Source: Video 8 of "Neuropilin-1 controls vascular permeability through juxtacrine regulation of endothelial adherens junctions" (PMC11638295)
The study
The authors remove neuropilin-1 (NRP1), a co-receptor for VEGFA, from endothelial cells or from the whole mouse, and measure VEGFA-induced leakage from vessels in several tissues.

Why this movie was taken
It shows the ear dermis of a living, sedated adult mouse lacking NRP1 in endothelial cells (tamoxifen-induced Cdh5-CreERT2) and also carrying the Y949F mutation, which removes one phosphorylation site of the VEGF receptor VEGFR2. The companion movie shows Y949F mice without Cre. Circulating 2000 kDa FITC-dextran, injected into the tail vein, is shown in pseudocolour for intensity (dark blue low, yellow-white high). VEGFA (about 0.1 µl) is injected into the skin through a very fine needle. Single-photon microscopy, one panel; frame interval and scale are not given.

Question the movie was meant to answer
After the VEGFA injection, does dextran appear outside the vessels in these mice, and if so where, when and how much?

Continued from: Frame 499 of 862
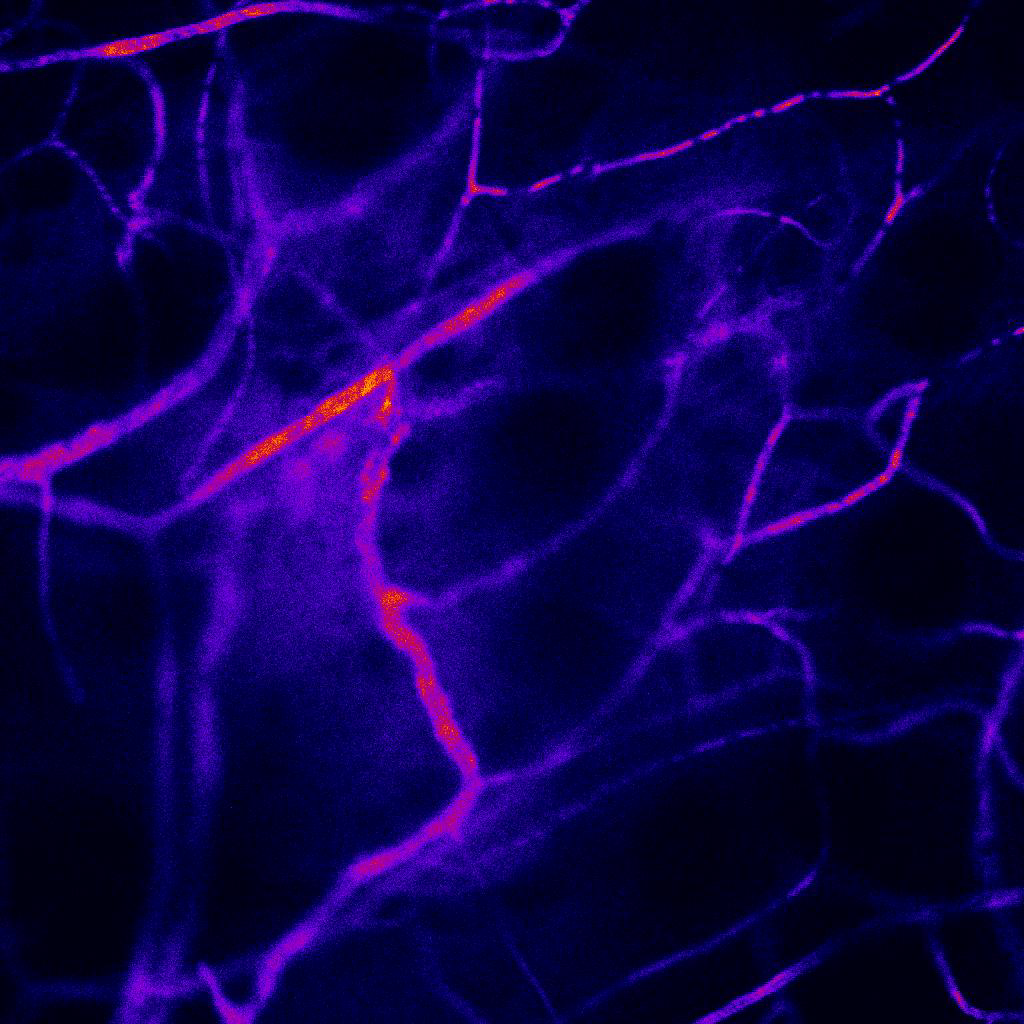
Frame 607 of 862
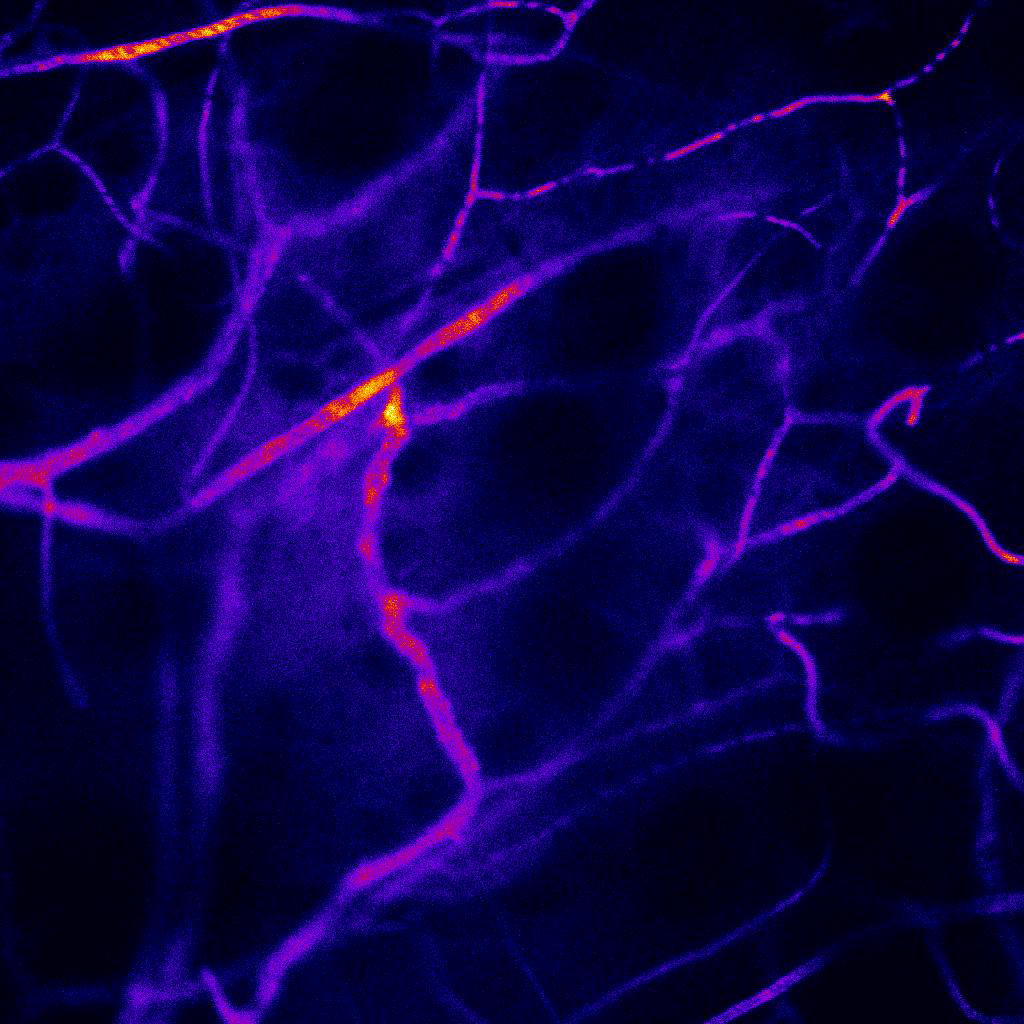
Leakage has passed its peak: dispersal now slightly exceeds fresh escape. The dextran beside the central venule softens a little and its edge does not advance, although the venule and straight vessel still carry plenty of tracer. Haze around the arched vessel and the wide vessel's branch point also weakens, by roughly a tenth to a fifth, as a thin capillary beside the arched vessel fills. Resealed junctions would explain this, as would slow spread into deeper matrix. Bleaching of stationary tracer could contribute, since blood keeps renewing the signal inside vessels, but the dermis between the arched vessel and the distant capillary loop still gains a little dextran, so spreading is part of it.

The venule's upper segment refills more continuously, and its branch-point spot returns brighter, joined to the straight vessel without a new halo. That supports plasma in a connecting lumen rather than an exit site.

In the capillary loop and its neighbours, abrupt gaps appear in different segments and then refill, as expected from passing red-cell trains or brief plugging by a leukocyte. No halo follows them, and the dermis on the loop's far side stays dark, so these walls probably still retain dextran.

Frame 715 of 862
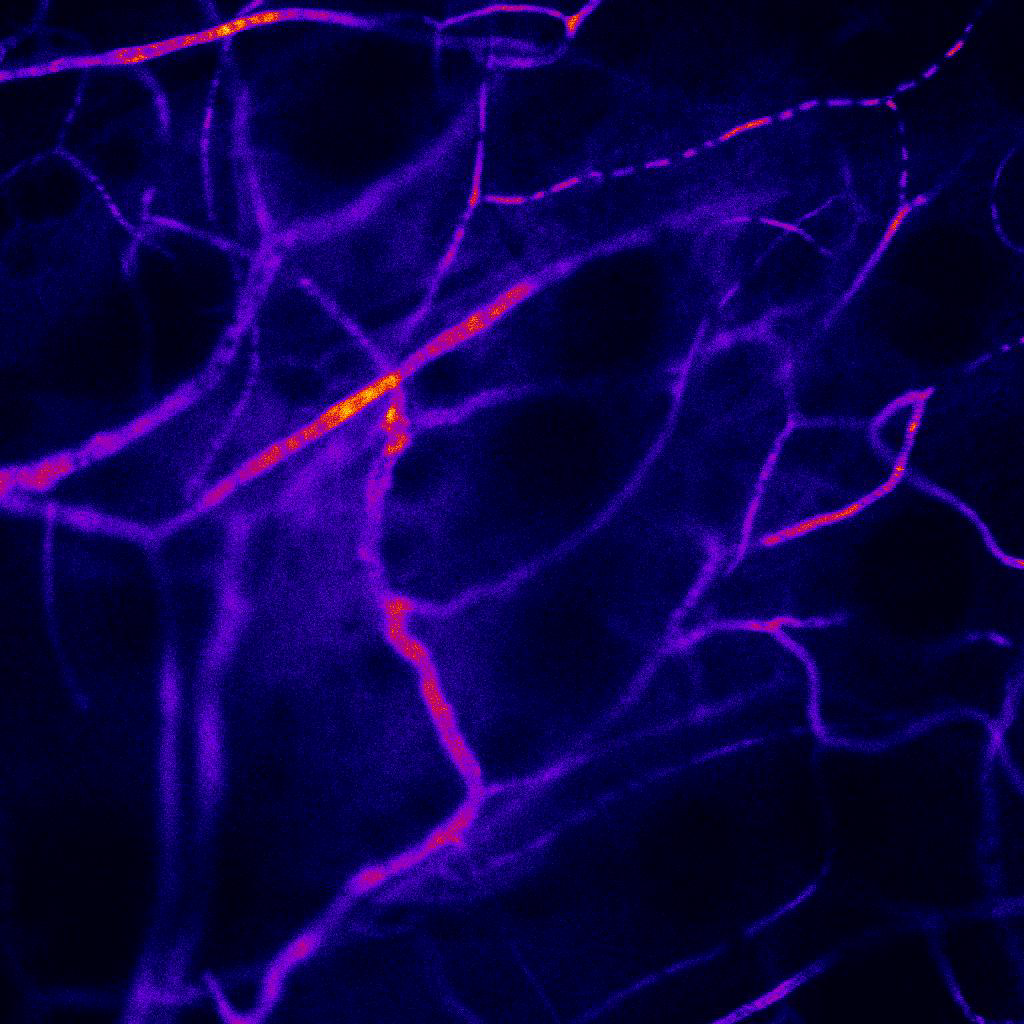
Leakage is in slow decline: the dextran pool beside the central venule keeps its reach but fades by nearly a tenth, while the venule and straight vessel still carry abundant tracer. Haze at the arched vessel and at the wide vessel's branch point weakens a little faster, and no further site opens. Junctions are probably resealed or leaking more slowly than dextran disperses. The thin haze farther out, between the arched vessel and the distant loop, holds steady, so bleaching alone is a poor explanation; dextran is evening out across the dermis.

Blood-cell traffic makes the most conspicuous changes. In the venule's upper segment, dark rounded gaps outlined by plasma come and go, and its branch-point signal breaks into mottled patches. Red-cell clumps or leukocytes rolling or sticking to the wall could do this; the tracer cannot distinguish them. Similar dark gaps appear in the wide vessel upstream of its branch point.

Capillaries near that branch point fill and empty in turn, and both limbs of the distant loop now carry plasma. None leaves a new halo, so perfusion varies without this tracer visibly escaping.

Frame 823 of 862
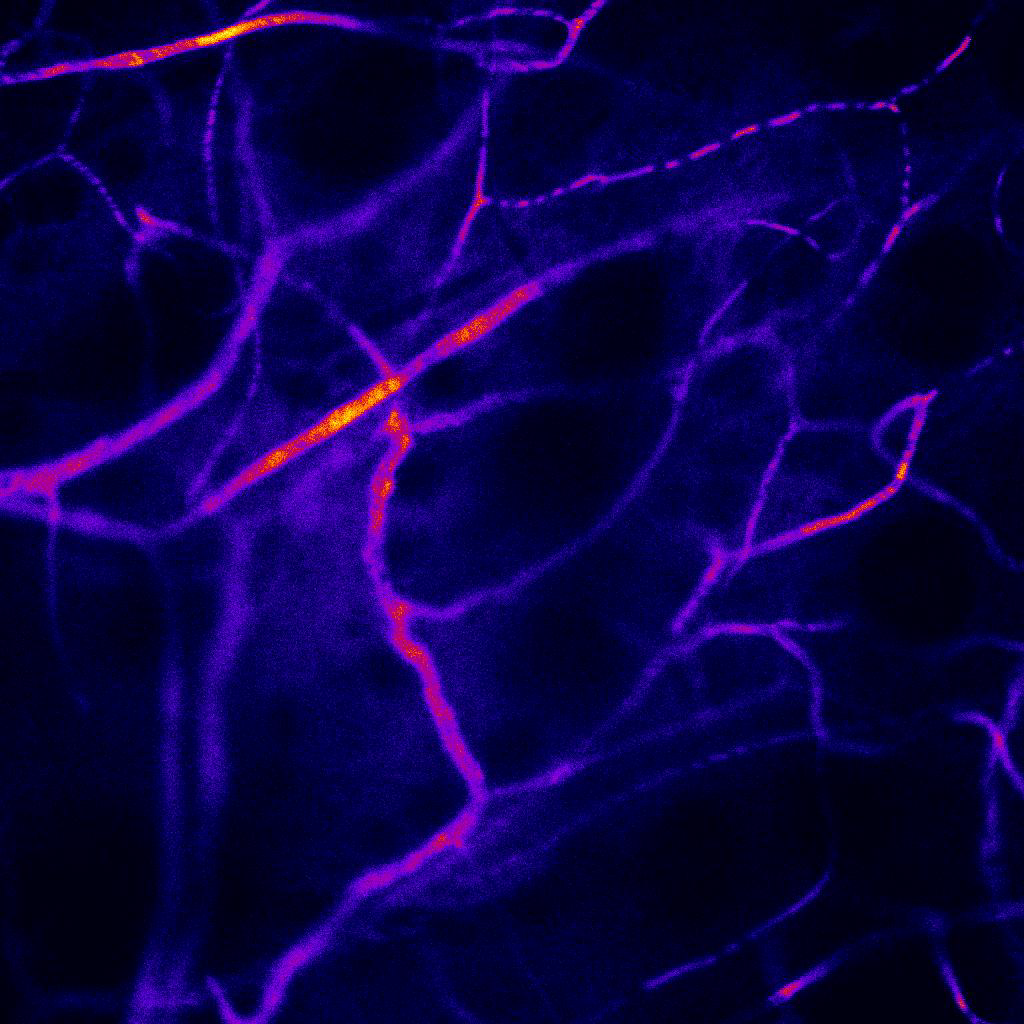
The leaked dextran keeps thinning slowly: the pool beside the central venule fades by about a tenth over this interval, and haze at the arched vessel and the wide vessel's branch point fades slightly more. The straight vessel stays full of tracer and the venule nearly so, so a lack of dextran in the blood does not explain the decline. Resealed junctions, or a slow leak outpaced by dispersal, fit equally well. Haze in the dermis farther from these sites hardly falls, as expected if dextran is spreading out rather than only bleaching.

Blood flow accounts for the quicker changes. The venule's upper segment and the wide vessel upstream lose most of their dark gaps and fill more evenly, so those blood-cell clumps or leukocytes were passing or only briefly attached. A short capillary meeting the straight vessel carries plasma in different stretches at different times, and a small capillary junction near the wide vessel flares repeatedly without leaving a halo, as expected of intact walls around intermittent flow.

Barrier failure thus stays local. How far losing endothelial NRP1 altered it requires the Cre-negative Y949F comparison.

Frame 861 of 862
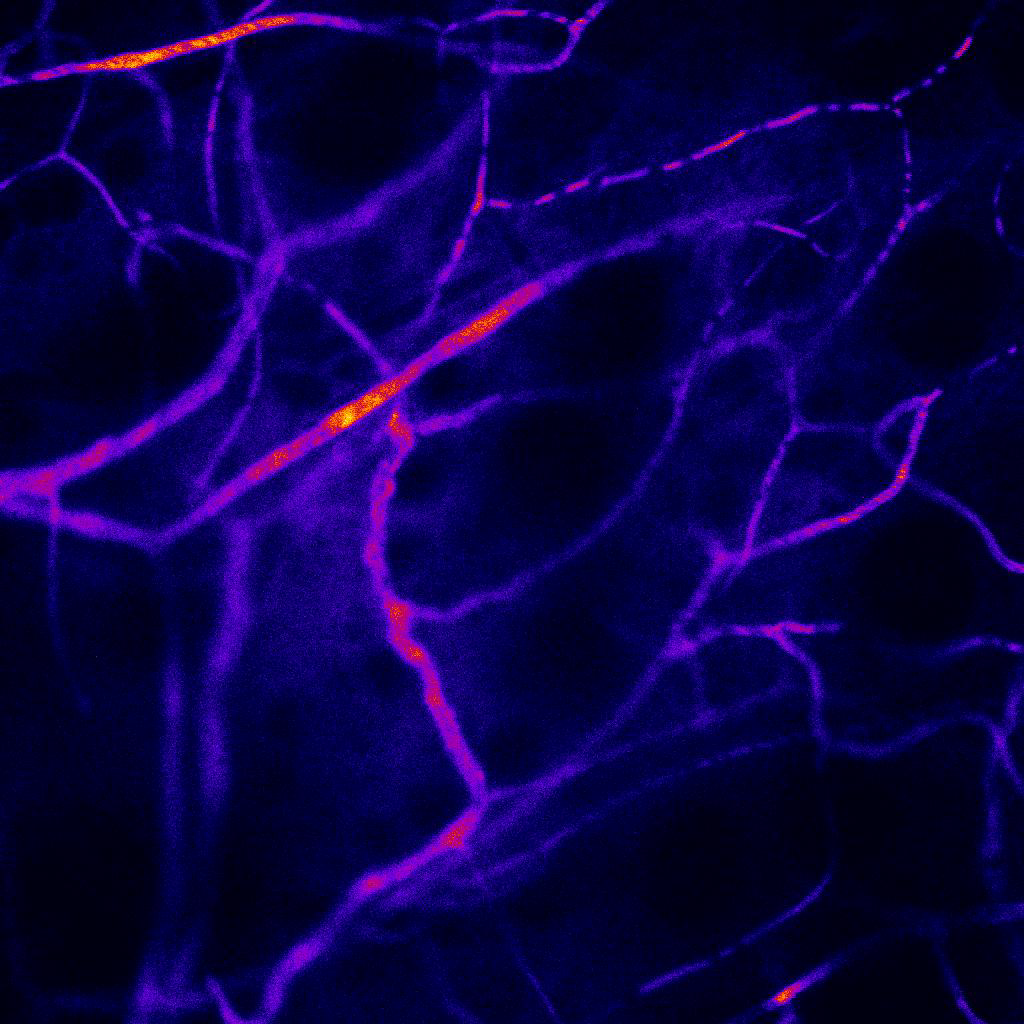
The dermis ends the recording with its leaked dextran thinned but not cleared. Little changes over this short interval, yet the haze is clearly below its earlier peak: the pool beside the central venule has lost more than a quarter of its signal since frame 391, and the arched vessel and the wide vessel's branch point about two fifths. Because both the venule and the straight vessel still carry tracer, escape has probably stopped or become slower than dispersal. No new site opens.

Flow still varies. The short capillary joining the straight vessel fills and empties along different stretches, the small junction near the wide vessel passes plasma into its side branch, and dark gaps return in the venule's upper segment, so blood cells still pass or briefly lodge there. None of these leaves a halo.

Over the whole movie, leakage very probably began after the tissue displacement, built up at the central venule, the arched vessel and the branch point, then stopped growing and slowly declined. Loss of endothelial NRP1 and Y949 signalling therefore did not abolish it, provided VEGFA rather than needle injury was the cause. This movie alone cannot show whether NRP1 loss raised or lowered the response.

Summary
Endothelial junctions hold large dextran in the blood, and VEGFA can loosen them, mainly in capillaries and postcapillary venules in other work (PMC6048163). Times are frame numbers, since no interval is given. At frame 1 the dermis between vessels is dark, so the barrier retains the tracer. From about frame 27 the central vessels fade, starting at one spot and spreading outward, probably because the needle or injected fluid displaces the tissue. From about frames 81–93, dextran builds up patchily along a central, venule-like vessel and a small arched vessel. From about frame 121 it also appears at a branch point of another wide vessel. Haze pools between the central venule and the neighbouring straight vessel, and total haze peaks around frames 390–500. It then thins at all three sites while the lumens stay bright: by the end the pool has lost about 30% of its signal and the other two sites about 40%. Thin haze farther out holds or still rises, so dextran is spreading outward; bleaching or clearance may add to the loss. Many beaded capillaries keep flowing without a halo of their own, so barrier failure stays local.

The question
Partly answered. Dextran very probably appears outside vessels: mostly around the central venule, less around the arched vessel and the wide vessel's branch point. It starts around frames 81–121, peaks near frames 390–500 and then declines. A wide vessel lay where the densest haze forms, so part of that haze may be this vessel out of focus. The injection is not visible. Needle injury is not excluded, although vehicle injected through a similar fine capillary caused no such leakage in other work (PMC6048163).

Leakage here is notable because VEGFA caused no significant dye leakage in the skin of Y949F mice in an earlier study (PMC4814575). The companion Y949F movie without Cre (identified from file order) also leaks; its haze builds more slowly, to about frame 700, and reaches a similar order. In the movie of mice with both NRP1 and intact VEGFR2, haze covers far more of the field, about 78% against 47% at the same threshold. That fits a weakened but not absent response here. With one movie each and unknown display scaling, the effect of NRP1 loss cannot be ranked.

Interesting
1. Rounded patches of dermis stay dark within the haze, including inside the venule's curve and beside the straight vessel (frames 391–861). Hair follicles, glands or fat cells may exclude dextran and steer its spread. The pattern is clear, the identity a guess. Test: label follicles, lipid and collagen during leakage.

2. The leaking venule's upper segment shows rounded dark gaps from about frame 79, before clear haze, and they come and go to the end. Plasma loss therefore cannot be their only cause. Leukocytes may adhere briefly, or red cells may clump in slow flow after the tissue is pressed. Confidence is low to moderate. Test: label red cells, platelets and leukocytes, with a vehicle injection.

3. Leakage stops growing while lumens still carry tracer, as in published VEGFA responses, where leaks close within minutes (PMC6048163). Junctions may reseal, or VEGFA may disperse, without Y949 signalling or endothelial NRP1. Confidence in the slowdown is good, in resealing low. Test: give a second dextran of another fluorophore during the decline and image VE-cadherin; only ongoing leakage would add the new tracer outside.

